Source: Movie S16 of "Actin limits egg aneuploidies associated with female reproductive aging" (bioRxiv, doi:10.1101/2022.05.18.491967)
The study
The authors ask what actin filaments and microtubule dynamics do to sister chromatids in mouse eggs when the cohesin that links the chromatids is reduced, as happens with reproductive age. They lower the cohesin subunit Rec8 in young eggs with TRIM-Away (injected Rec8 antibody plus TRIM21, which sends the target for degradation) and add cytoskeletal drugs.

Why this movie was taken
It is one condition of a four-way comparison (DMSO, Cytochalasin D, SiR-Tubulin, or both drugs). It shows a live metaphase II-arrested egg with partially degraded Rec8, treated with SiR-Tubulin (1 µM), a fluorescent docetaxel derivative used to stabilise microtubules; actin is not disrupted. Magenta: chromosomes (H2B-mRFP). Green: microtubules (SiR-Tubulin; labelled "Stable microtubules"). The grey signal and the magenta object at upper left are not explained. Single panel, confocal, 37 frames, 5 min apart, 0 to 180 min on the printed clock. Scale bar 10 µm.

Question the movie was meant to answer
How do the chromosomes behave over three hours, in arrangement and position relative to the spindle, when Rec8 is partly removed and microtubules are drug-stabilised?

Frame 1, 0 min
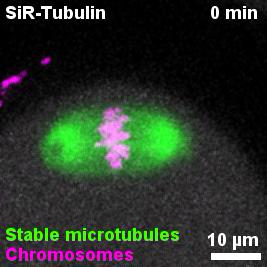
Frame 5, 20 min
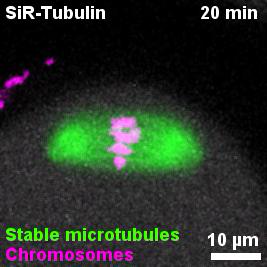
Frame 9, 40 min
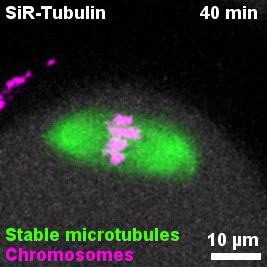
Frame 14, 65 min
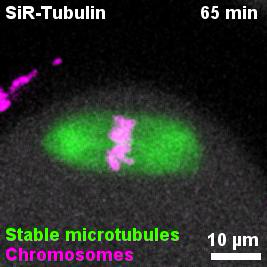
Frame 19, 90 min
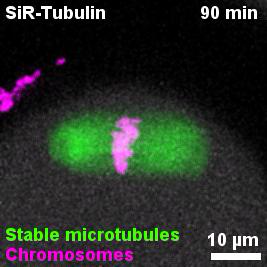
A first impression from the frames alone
Pole dominance reverses: the pole at least as SiR-Tubulin-rich at the start becomes the poor one, and the plate settles nearer the other pole. Seen: at 0–10 min the pole farther from the presumed polar body has a compact focus at least as strong as the other. By about 60–70 min that focus has spread and dimmed, while the pole nearer the polar body keeps its focus to 180 min. The plate then sits about 1.4–1.5 µm off-centre toward the retained focus (earlier measurement). Known: kinetochore-fibre forces and pole-focusing factors help set plate position, and mouse egg poles are built from acentriolar MTOCs that can redistribute. Inference: uniform bleaching would dim both poles but would not reverse their ranking or lengthen one half-spindle. A drug-stabilised acentriolar spindle may therefore lose symmetry by one pole dispersing its microtubules. Out-of-plane tilt remains a serious alternative for the intensity change.

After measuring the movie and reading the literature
One egg spindle pole blurs; its partner stays focused
In one of three drug-treated mouse eggs, the two ends of the chromosome-separating spindle start equally bright, but over three hours one end blurs, dims and lengthens while the other stays compact; part or all of the brightness change could come from the spindle rolling under the microscope.

What could not be tested comes first. There is one two-dimensional view, no pole marker and no normal-Rec8 egg with SiR-Tubulin, and the pattern appears in 1 of the 3 SiR-Tubulin movies. S13 keeps two similar poles and a centred plate. S17 dims in one half, but the same pole leads throughout and the plate sits slightly toward the dimmer end, the opposite direction.

Within this egg, the one-sided change is there. The poles start equal rather than ranked: near/far brightness is 0.94-1.01 until 45 min, with some early clipping, then 1.33 at 100 and 1.75 at 180 min. Contrast within the far half falls from 1.71 to 1.45, but barely changes in the near half (1.75 to 1.72). The far half lengthens from 14.0 to 16.3 µm and its end widens from 10.7 to 11.7 µm. Total signal is not conserved: far/near rises to 1.34, then settles near 0.95.

Bleaching cannot cause one-sided contrast loss, but three-dimensional motion might. The spindle turns, and its plate tilts by up to about 20°. In a toy model of 3150 viewing configurations, 85 mimic the dimming, contrast loss and kept width, for instance when an off-axis focus leaves a single section. None also lengthens the far half by 8% or more, while about 17% was seen. So the lengthening, not the brightness, is the best evidence for a real change. I put real loosening at about 0.5 and a purely optical cause at 0.4.

The plate offset from the spindle ends is real, about 1.5-1.8 µm late. Under the half-max edges, more than half comes from far-half lengthening and the rest from near-half shortening. Between the brightest zones it stays near zero, though the far focus is poorly defined late. Onsets overlap (15-35 versus 15-50 min) and frame-to-frame changes are uncorrelated. Thus a link from pole loss to plate displacement is not supported, and MTOC redistribution is untested.

The paper prints this egg in Fig. 4a, where the asymmetry is visible, but plots only chromatid scatter and speed. In the published version, the passages read say nothing about poles. The nearest paper opened, on HeLa spindles with unequal centrioles, has the shorter half at the weaker pole and restores near symmetry with taxol. What remains new is one egg with gradual one-sided blurring under a taxane. It merits a check in the original stacks, no more.

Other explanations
1. Optical only: roll of an off-axis focus, tilt or depth attenuation, 0.4. For: certain 3D motion; 85 of 3150 model configurations reproduce dimming, contrast loss and kept width; S17 dims unequally. Against: none gives R lengthening of 8% or more (observed about 17%), and simple tilt about the left focus in a section narrows the end (11.6 to 6.0 µm at 15°). The model is a rigid idealised shape, so another shape could still do it.
2. Bleaching or dye loss alone, <0.03. Explains the shared decline, also in S13 and S17, not one-sided contrast loss.
3. Saturation or display scaling alone, <0.05. Early clipping may hide a small initial ranking; divergence develops after it stops.
4. Unequal k-fibre force displacing the plate, 0.1 as the cause of the offset. For: L half shortens 1.3 µm. Against: offset between brightest zones is about 0, no temporal coupling, and S17's plate sits toward the dimmer end.
5. Consequence of Rec8 loss, 0.05. Absent in S13 with full loss; no normal-Rec8 control.
Rivals 4 and 5 overlap with the others and are not exclusive.

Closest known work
Nearest: PMC4536468 (opened, passages read). HeLa cells with unequal centriole numbers have unequal half-spindles and an off-centre plate; the one-centriole pole has the SHORTER half, and brief 10 nM taxol restores near symmetry. Same: unequal poles with an off-centre plate. Differs: centriolar mitosis; here the blurred pole has the LONGER half, in a taxane-treated egg. What is left as new: gradual one-sided loss of focus in a taxane-treated metaphase II egg, n = 1 of 3, cause untested.

PMC10348741 (opened, passages read): dynein-inhibited mammalian spindles with unfocused poles keep mean k-fibre length but lose length coordination. Differs: not oocytes; no single-pole case in passages read.

PMC9769001 (opened, passages read): taxol enlarges mouse oocyte spindles and adds asters; ADD1 stays at poles. No pole asymmetry in passages read.

PMC9858517 (opened, passages read): published version of the source.

Not opened, search abstract only: PMC8586017 (Cenp-V-null mouse oocytes, unfocused poles); PMC3777981 (pole markers in vitrified-warmed oocytes).

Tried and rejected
- My first claim that the half totals stay within about 10% throughout was wrong: R/L ranges from 1.34 to 0.90.
- My first tilt model was too narrow; a wider grid found optical configurations that mimic all but the lengthening.
- Fixed-threshold masks shrink with bleaching and caught a side object in S13 (half-length 17.6 µm); half-max edges used instead.
- Edge-width defocus test: neither end changed consistently.
- Plate thickness: no clear widening (5.8 early, 4.5-5.2 µm late), so no support for strong tilt in a projection.
- Lag analysis: no lead or lag.
- Noise statistics did not decide between section and projection.
- S11: actin outline only.

